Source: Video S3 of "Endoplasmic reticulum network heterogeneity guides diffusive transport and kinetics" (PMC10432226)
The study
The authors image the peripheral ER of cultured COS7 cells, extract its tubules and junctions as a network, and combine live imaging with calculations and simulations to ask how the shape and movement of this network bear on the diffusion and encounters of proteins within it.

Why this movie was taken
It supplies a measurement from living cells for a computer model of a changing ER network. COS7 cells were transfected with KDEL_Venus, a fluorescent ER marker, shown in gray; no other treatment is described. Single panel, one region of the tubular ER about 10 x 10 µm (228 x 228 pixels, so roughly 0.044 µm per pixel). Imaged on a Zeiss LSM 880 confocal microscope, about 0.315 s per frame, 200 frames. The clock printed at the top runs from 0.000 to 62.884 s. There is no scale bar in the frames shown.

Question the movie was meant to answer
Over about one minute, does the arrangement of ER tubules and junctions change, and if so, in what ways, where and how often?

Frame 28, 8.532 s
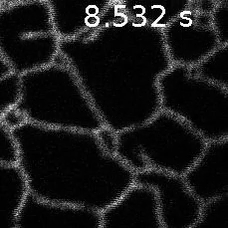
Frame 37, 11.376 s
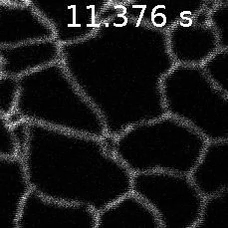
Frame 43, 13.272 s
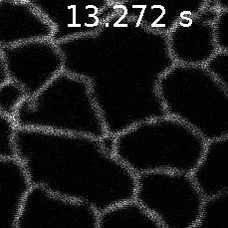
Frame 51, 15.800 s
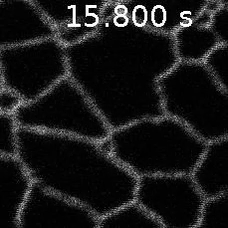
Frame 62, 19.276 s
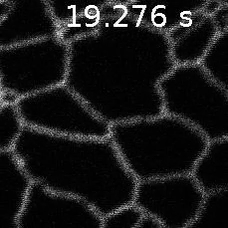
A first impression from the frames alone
A bend stays at nearly one place for over 30 s while its tubule's junctions move and a sprout comes and goes. Seen: the tubule is straight at first and kinks from about 7 s. In most sampled frames up to about 41 s the bend lies within roughly 0.5 µm of one cytoplasmic position. Over that time the tubule's end junctions slide, and a sprout grows from the same tubule and withdraws. The bend is gone or displaced by 43-45 s. Elsewhere kinks snap straight in about a second or less. Known: a tubule under tension should straighten between its junctions. Inference: a point tether (microtubule, organelle or plasma-membrane contact) pins the tubule mid-span and then lets go. The network would then have hidden mechanical nodes that are not junctions, which a tension-only network model would miss.

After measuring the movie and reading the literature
One ER tubule stays bent for half a minute
In one filmed cell, one tube of the internal membrane network was drawn sideways into a bend that stayed in roughly the same place for about 35 seconds while its ends moved, weakened while a side branch grew, and then relaxed; what held it was not visible.

Three things stand against the bold version of this finding. It is one tubule in one cell. The test for a cause (co-imaged microtubules or organelles, or their disruption) cannot be run here. And two tests that could be run came out weak. In 5 s windows the bend was quieter than both end junctions in only 1 of 7, and quieter in the lab frame than relative to the junctions in 4 of 7, by small margins. While a sprout grew from the upper arm (frames 80-112), the bend measured to the sprout's root was only 0.19 µm, often a smooth curve.

What is seen: the tubule lay straight for 6 s (deviation 0.06 ± 0.05 µm), then its middle moved left between 5.7 and 9.5 s while its junctions did not. From 7 to 42.3 s it deviated by more than 0.2 µm from the line between its junctions in 113 of 113 frames. The apex stayed within 0.5 µm of its median throughout, drifting 0.3-0.4 µm; over the whole period it wandered 0.18 µm RMS, against 0.31 and 0.53 µm for the junctions. The clean bend fills frames 23-79 and about 117-135, with the weaker stretch between. A bud left the apex briefly at about 39 s. The bend relaxed from 41.4 to 44.9 s.

It is not the only lasting bend: an automatic survey finds 13 tracks of 3 s or more, including a lower-left kink of 13.6 s whose corner travels 0.7 µm. The first reader's contrast with fast-straightening kinks is therefore wrong.

The sideways onset makes an unseen outside attachment the likeliest cause (0.75 for onset and first hold), but whether one attachment lasted throughout is about even (0.45), and a fixed point tether is less likely than not (0.35). All this is inference.

The claim that a tension-only model would miss such bends is only partly borne out. The paper's own simulation has fewer bends (1.8% of edge measurements against 12.9% here, scales not matched) but does have some, up to 10.5 s.

The source paper uses the movie to count new tubules and reports no kinks or pins in the text and figures examined. The idea is already in print: PMC11494354 says kinks in ER tubules likely mark connections to other structures and models pinning, and PMC8355327 infers attachments at two-way junctions. What is left is one timed example.

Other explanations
1) Slowly moving motor or organelle rather than a fixed tether, 0.35. For: active onset, drift, apex bud at 123-125, a neighbouring kink travelling 0.7 µm. Against: little net travel in 35 s.
2) Two successive causes: an attachment in 23-79, then the sprout's pull shaping the arm in 80-112, then another attachment or the same one, 0.35 (overlaps 1). For: bend only 0.19 µm to the sprout root, two survey tracks. Against: the apex lies within about 0.3 µm throughout and the bend is present just after the sprout goes.
3) Unresolved or out-of-plane third ER tubule, 0.1. For: bud and brighter apex in 113-135. Against: no arm or brightness excess in 23-104.
4) Passive draping over an unlabelled obstacle, 0.1. For: roughly stationary. Against: the tubule itself moved left at onset.
5) Slack, intrinsic curvature or slow tension relaxation, 0.1. For: the tension-only simulation also has some bends (67 tracks, longest 10.5 s). Against: straight for 6 s first, then actively displaced.
6) Tracking or imaging artefact, <0.02.

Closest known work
Nearest: PMC11494354 (passages opened), PNAS 2024, COS7 liquid-network study. It says 'the kinks that sometimes appear in long ER tubules are likely associated with connections to other cellular structures (analogous to the pinning points)' and simulates temporary pinning of junctions. Same: explanation and modelling consequence. Differs: no single kink followed in the passages read.
PMC8355327 (passages opened), Vero/MRC5 2021: two-way junctions need a third component, so imply contact sites or microtubules; about 18% of tubules have sustained curvature. Differs: no onset-hold-release history of one kink in the passages read.
PMC5705721 (passages opened): tubule flexibility, transient microtubule or vesicle interaction.
Persistent points in plant ER: cited in PMC11494354, primary paper not opened.
LEFT AS NEW: one timed example (onset, about 35 s, release). The idea is not new.

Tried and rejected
'Elsewhere kinks snap straight in about a second': rejected (13.6 s kink). 'Bend fixed at one point': narrowed (drift 0.3-0.4 µm; quieter than both junctions in 1 of 7 windows). 'One unbroken sharp bend for 36 s': narrowed, weak during the sprout. 'A tension-only network would miss this': weakened. In mmc5, 1.8% of edge measurements are bent (deviation/chord >0.15, turn >30°) against 12.9% here, but simulated bends exist, 67 tracks, longest 10.5 s in a 15 s movie; scale and smoothing differ, so the ratio is only a guide. Hidden third tubule: not seen in 23-104. Return to the same site later: buds in 159-165 lie about 15-20 px away. First apex measure jumped at 105-113 and was replaced. Needed and not possible: a second channel for microtubules or organelles, microtubule disruption, other cells.

